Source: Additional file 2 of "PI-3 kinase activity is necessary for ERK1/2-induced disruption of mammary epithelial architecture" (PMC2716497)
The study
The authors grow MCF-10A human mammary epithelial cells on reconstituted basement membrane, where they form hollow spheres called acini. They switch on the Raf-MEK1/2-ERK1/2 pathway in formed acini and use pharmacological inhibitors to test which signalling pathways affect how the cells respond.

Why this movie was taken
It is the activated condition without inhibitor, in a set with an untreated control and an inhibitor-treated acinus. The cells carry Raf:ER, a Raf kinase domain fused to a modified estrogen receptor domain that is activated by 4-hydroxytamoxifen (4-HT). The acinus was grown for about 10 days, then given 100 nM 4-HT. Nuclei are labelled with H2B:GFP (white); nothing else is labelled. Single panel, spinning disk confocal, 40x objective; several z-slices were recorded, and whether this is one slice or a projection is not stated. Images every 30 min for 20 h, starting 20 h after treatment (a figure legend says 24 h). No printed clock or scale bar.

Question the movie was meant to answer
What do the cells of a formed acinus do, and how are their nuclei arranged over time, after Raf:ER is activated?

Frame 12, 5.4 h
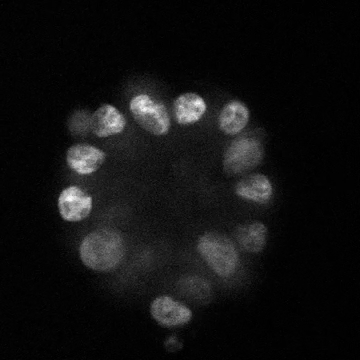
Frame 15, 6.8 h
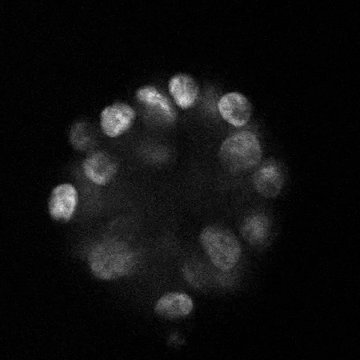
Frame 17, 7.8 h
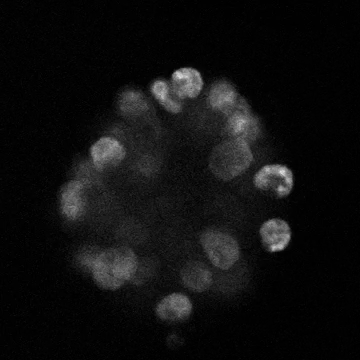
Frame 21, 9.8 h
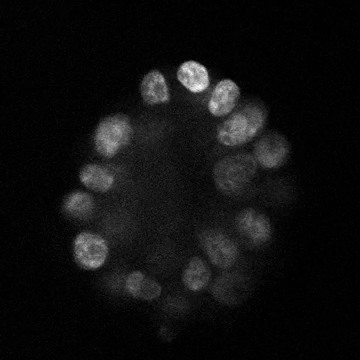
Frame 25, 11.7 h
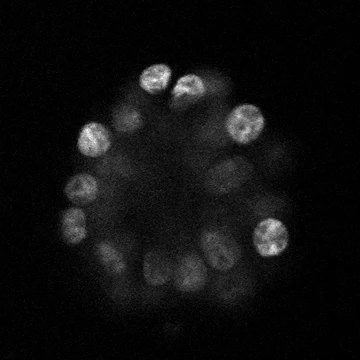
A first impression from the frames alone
One large dim cell drops from the rim and creeps inward for about 14 h while other cells overtake it on its basal side. Seen: a large, weakly labelled nucleus lies at or near the flank rim at 5.4-6.8 h. It then stays traceable, with some blurring around 14-15.6 h, to a position well inside the ring at 18-20 h, a net shift of roughly one and a half to two nuclear diameters. Smaller, brighter nuclei pass outside it, many times faster. The notes judge its inner position at single moments and do not join the whole track. Inference: this may be slow loss of basal contact (delamination toward the lumen) by a cell that does not join the stream, perhaps through lower pathway response, higher ploidy or different adhesion. A flattened cell on the cap is the main alternative.

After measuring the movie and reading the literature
One large, dim cell slowly leaves the rim
In one hollow ball of breast cells with an activated growth pathway, one large, faint nucleus shifts from the wall to well inside the ring over about 15 hours, but a single optical plane cannot show whether it entered the cavity or slid along the curved shell, and at least one other cell makes a similar shift faster.

The deciding test, other z-slices with a membrane or basement-membrane label, cannot be run on this file. What follows concerns one nucleus in one acinus.

The displacement itself holds. A large, faint nucleus on the right wall at about 5.4-7 h ends well inside the ring at 20 h. Its net shift is 63 px, 1.6-2 nuclear diameters, and its distance from the centre falls from about three quarters to one quarter of the radius. A kymograph shows a continuous streak. Another large dim nucleus hardly moves, so the whole acinus did not drift.

Several parts of the first description need correcting. The movement is phased: an early step partly produced by neighbours bulging outward, a sideways pause, a longer inward run, then a near stop. Rim steps are only about 1.7 times larger, from unchecked links and against 3 px of jitter, so 'many times faster' is not shown. The nucleus is large, but its faintness matches other inner detections and may partly reflect position. It is not alone: a brighter left-rim nucleus travels as far inward in 3.4 h.

Identity is likely but not certain. It overlaps a neighbour before frame 12 and is faint and bilobed at frames 29-31, although steps, size and faintness agree across the gap.

Entry into the lumen cannot be decided. In favour, at frames 37-42 it is as sharp as the sharp rim nuclei while the ring keeps its full radius. Against, at frames 25-36 its sharpness is only average, the objective has an NA of 0.60, and the other inward-moving nucleus blurs, as expected if some cells pass over the shell. I put displacement toward the lumen at about 50% and sliding on the shell at about 36%. Loss of basal contact, ploidy and weak signalling are guesses.

No such shift appears in the untreated or LY294002 acinus: 7 nuclei followed there moved 2-7 px over frames 16-42, but the first 15 frames were not tracked and each condition is one acinus. Dependence on the pathway is therefore consistent with, not tested by, these movies.

Figure 5b already plots a track ending at this nucleus, among other inward tracks, and the text reports motility and lumen occupancy without discussing this cell in the passages read. This is a modest individual case of a reported behaviour.

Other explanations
1. The cell stays on the shell and slides over a flattened or oblique cap within the optical section; about 36%. For: one plane, NA 0.60 objective, inner nuclei also in the other two acini, only average sharpness at frames 25-36, faintness shared with other inner detections, and a wide faint nucleus fits a cell seen face-on. Against: the ring did not shrink, and it was already large, round and sharp-edged near the rim at frames 15-17.
2. Two nuclei joined around frames 29-31; about 10%. For: bilobed form and contrast dip. Against: similar steps, size and faintness before and after.
3. Drift, rotation or focus change of the whole acinus; about 4%. Against: lower-right dim nucleus moves 5 px net, radius stable.
4. A passive form of the best explanation: the outer layer bulges and crowding pushes the cell inward. It fits frames 15-19 and cannot be separated from active movement.

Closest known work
Nearest paper opened: PMC2716497 (source, opened in parts). Same acinus; the track is plotted, and Raf:ER motility and lumen filling are stated. Left as new: only the timing and the contrast of this one cell with its neighbours.
PMC7373425 (keyword passages only): light-sheet tracking in mouse mammary acini with an inducible oncogene; filled lumens in tissue-wide induction; different cells and oncogene, no matching single-cell track in the passages read.
The source paper's reference 25, the authors' earlier real-time imaging study: not available under the id I tried; known only through the source paper's summary.
PMC3163222 (seen in search, not opened): MCF-10A line with conditional oncogene expression in established 3D culture.
From memory, untested: single oncogene-expressing cells moving into the lumen of MCF-10A acini; the id I tried was not available.

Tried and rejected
The first outline-detection script returned nothing and was replaced by a faster one. Debris picking in a check hit its search border and was not used; the debris follow in a check (11 px net) is also weak, so the static lower-right nucleus serves as control. Depth from the outline varies with the mask (checks disagree, mainly at frames 20-30), so r/R and lab-frame position carry the claim. My earlier statement that the speed ratio is a lower bound was withdrawn: the links are unverified. Frames 1-15 of the other movies were not tracked, for lack of remaining calls. Searches found no matching track.

